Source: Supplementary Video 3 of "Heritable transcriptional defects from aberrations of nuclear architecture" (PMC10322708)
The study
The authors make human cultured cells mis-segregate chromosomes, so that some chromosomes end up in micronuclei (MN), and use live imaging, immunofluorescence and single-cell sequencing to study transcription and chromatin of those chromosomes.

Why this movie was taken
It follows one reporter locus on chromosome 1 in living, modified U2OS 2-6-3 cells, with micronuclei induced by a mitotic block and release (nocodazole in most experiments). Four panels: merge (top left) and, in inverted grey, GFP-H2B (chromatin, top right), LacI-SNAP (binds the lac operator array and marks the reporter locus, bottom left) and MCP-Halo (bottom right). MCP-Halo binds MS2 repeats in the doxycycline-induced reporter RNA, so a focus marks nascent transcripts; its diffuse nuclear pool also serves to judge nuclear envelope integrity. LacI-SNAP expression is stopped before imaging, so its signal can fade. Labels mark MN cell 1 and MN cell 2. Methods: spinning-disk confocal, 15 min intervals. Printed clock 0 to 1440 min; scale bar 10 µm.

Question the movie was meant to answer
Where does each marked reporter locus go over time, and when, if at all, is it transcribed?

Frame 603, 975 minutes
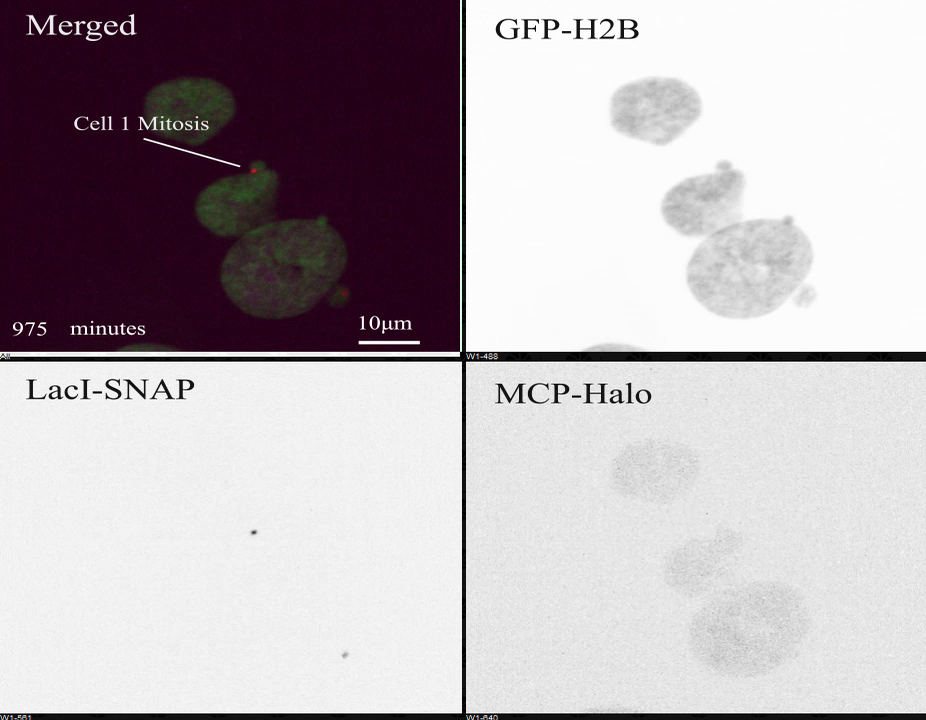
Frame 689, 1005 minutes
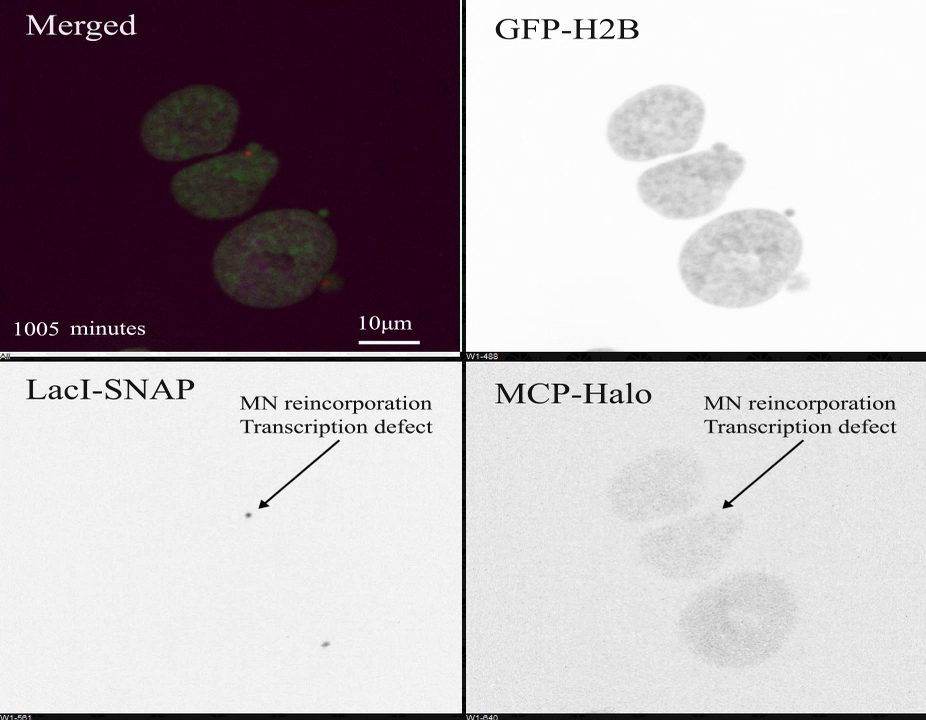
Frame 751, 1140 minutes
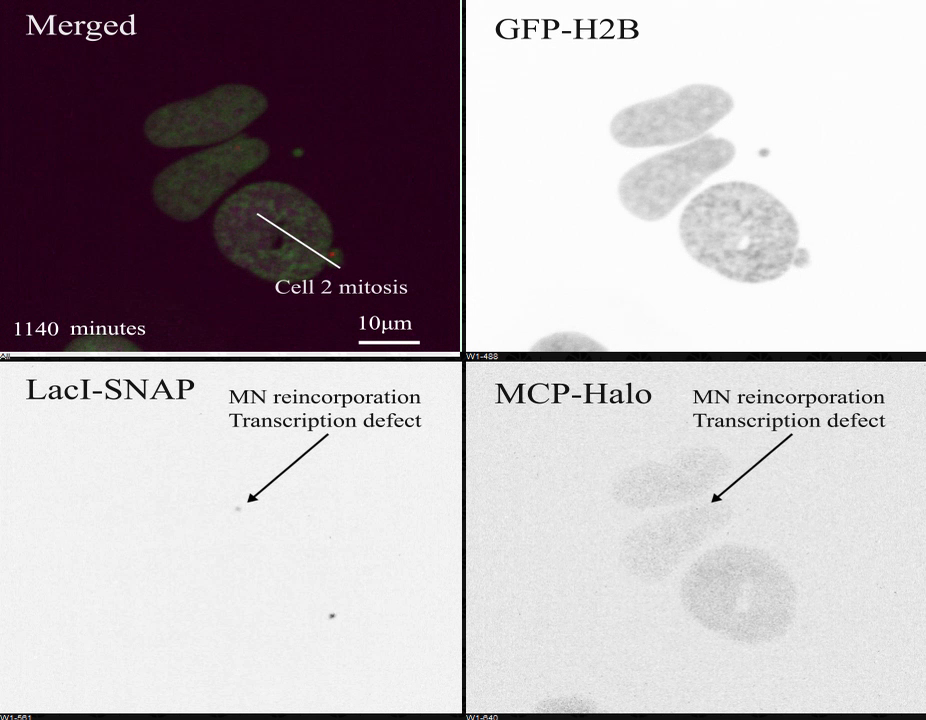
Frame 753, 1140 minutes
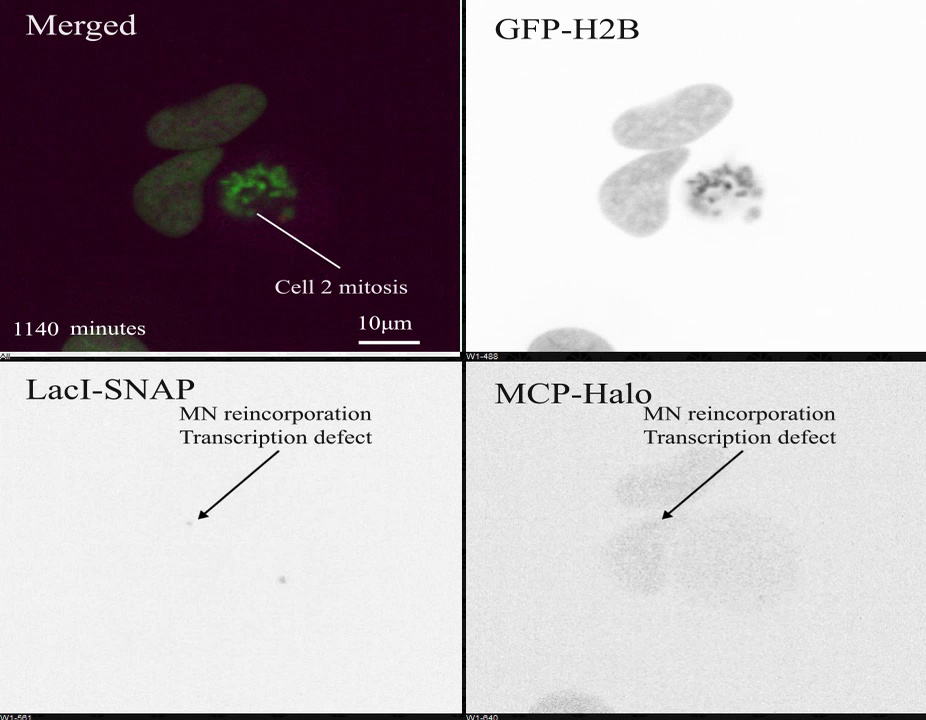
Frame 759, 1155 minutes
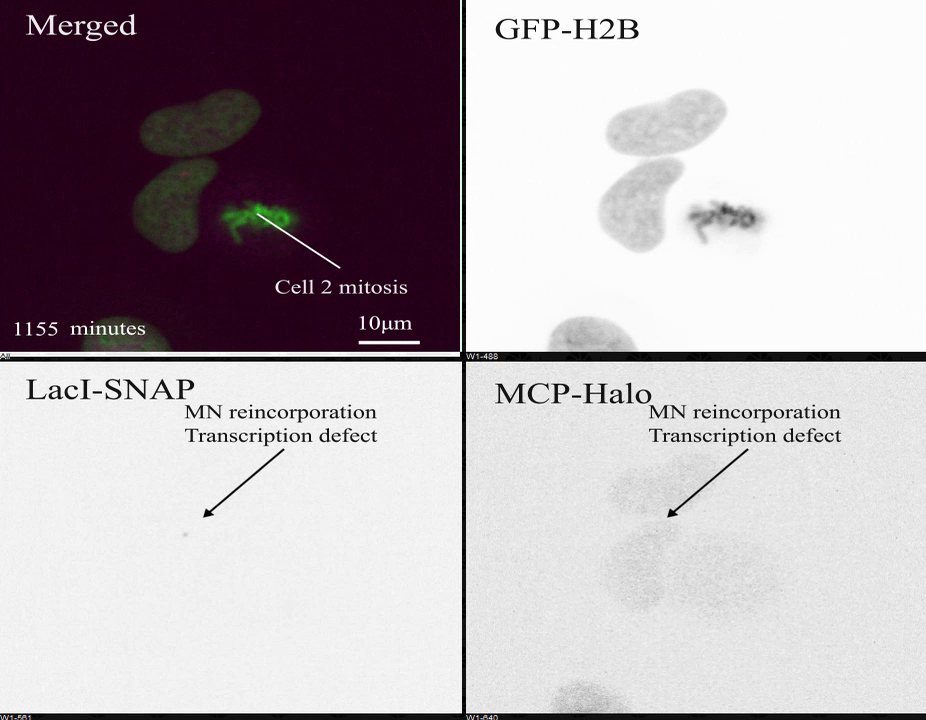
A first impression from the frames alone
Cell 1's locus begins weak firing only after its bud flattens into the nucleus, so late access could explain part of the 'transcription defect'. Seen: at 975-1065 minutes LacI lies at the junction between the daughter nucleus and a small bud, without a sustained MCP focus. The bud is no longer distinct by about 1110 minutes and LacI then lies inside the margin. MCP at LacI is the highest in that nucleus from about 1140 minutes. Inference: the locus may have sat in a poorly supplied bud or neck until it was absorbed in G1, so part of the delay would come from late physical merging and not from inherited chromatin marks. The notes report the bud flattening and the firing onset but do not link them. Two timings in one cell could coincide by chance.

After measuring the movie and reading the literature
Returning chromosome marker first sits beside a bud
In one cell, a chromosome marker returning from a ruptured micronucleus sits for about an hour and a half at the base of a small nuclear bud that holds little of the RNA-reporter protein, and steady weak transcription is seen only after the bud has flattened; whether the bud causes any of the delay is untested, and it cannot explain the low output that lasts for hours afterwards.

What could not be tested comes first: there are no raw z-stacks, no envelope marker, and only one locus of this kind (1 of 1). The bud-to-firing link is therefore a sequence in one cell, and its cause is untested.

When a chromosome returns from a ruptured micronucleus, 'reincorporated' sounds instantaneous. In cell 1 it was not. From telophase the daughter nucleus carries a small H2B-positive bud about 2 um across, with the LacI-marked locus at its base: at the two-dimensional edge at 975-990 min, just inside it at 1005-1050, and about 1.2 um inside from 1065 as the base widens. The bud shrinks at 1065-1080 and is not detected from 1095.

The bud's H2B is close to that of the nucleus, but its MCP-Halo pool is only about 0.2-0.6 of the nuclear level at 975-1035 min. The clearest point is 975, free of arrows, where 0 of 150 margin discs were as low. Recovery is unclear: 0.35 at 1065, 0.81 at 1080, and 0.21 at the former bud tip at 1095, and the two readouts disagree at 1050. Edge blur may contribute.

MCP at the locus does not stand out from control positions until 1050. It exceeds nearly all of them briefly at 1065, 1095 and 1110, and at 9 of 9 time points from 1140 to 1260. The paper's curve, almost certainly of this locus, crosses its detection line at about 4.25-4.5 h, or 1170-1185 min.

Does late access explain the defect? Part of the early delay, perhaps. Cell 2's locus returns in an MCP-rich lobe with signal in its first interphase frame, so lobe shape alone does not prevent firing, though that is one locus with a different history. Against the idea, cell 1's locus adjoins well-supplied nucleoplasm before it fires steadily, its first excesses occur while the bud area still reads low, and the published trace stays below controls for hours after absorption. Damage-linked repression, found in 16 of 17 defective reporters, fits the lasting shortfall better, though damage was not imaged here.

The other five movies lack the reporter. Returning chromosomes in 2 of 2 measured (Videos 5 and 6) also sit in buds, without selective loss of the nuclear marker.

The paper plots the late weak firing and shows the cell; the passages read do not discuss the bud or late merging. No other paper was opened in full, so novelty is uncertain. This is a modest single-cell caveat to dating reincorporation.

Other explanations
1. Inherited damage or chromatin state sets delay and low output; the bud is coincident or downstream (about 60%; the leading account). For: 16 of 17 defective reporters had gammaH2AX damage against 4 of 32 recovered; MN-bodies have low RNAP2-Ser5ph and H3K27ac; output stays low after absorption. Against: damage was not imaged in this cell.
2. Detection limit: low MCP in bud and neck hides transcription (about 10%). For: low bud MCP. Against: adjacent nucleoplasm has normal MCP, so a control-sized focus (about 3x nucleoplasm) should show.
3. Slow recovery unrelated to the bud (about 5%). For: the paper's 'normal recovery' example stays near threshold until about 4.75 h and then reaches control level; Ext. Fig. 8b is also late. Bud status there is not stated.
4. Measurement artefact for bud MCP (edge blur, chroma smear, arrow occlusion, focus; about 15% for this part only, and not exclusive with 1-3). For: the former bud tip still reads 0.21 at 1095; merge and panel disagree at 1050; few usable pixels. Against: at 975 the panel has no arrow, 47 px and 0 of 150 margin discs as low, with bud H2B 0.88.

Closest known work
Only PMC10322708 (the source) was opened. Same: this cell's late weak firing is plotted, and micronuclear transcription defects are attributed to defective nuclear import. Left as new: the bud, the locus at its base, the low bud MCP, and the order of bud loss and sustained firing, in one cell. Not opened (title and abstract opening only): PMC10322720, chromatin changes after transit through micronuclei; PMC2851613, nuclear buds in HeLa H2B-GFP; PMC7502055, micronucleus reincorporation at mitosis; PMC6051344, fate of micronuclear chromatids at the next division. Their full texts could contain related buds, so absence from print is not shown.

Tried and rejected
An automatic LacI tracker locked onto the annotation arrow; replaced by seeded tracking. Panel registration failed with annotations present, so offsets from unannotated frames were used. LacI is lost after about 1260 min, so the later course rests on Fig. 2e. Rejected: 'late access explains the whole defect'; 'any lobe delays firing' (cell 2's locus has MCP signal in a lobe in its first interphase frame). Not supported: 'returning buds generally lack nuclear protein' (0 of 2 movies; NLS/H2B at the MDC1 spot about 0.9 in later Video 6 frames and about 1.0-1.4 in Video 5). Not supported: 'bud supply recovers before firing begins' (0.35 at 1065, 0.21 at 1095).

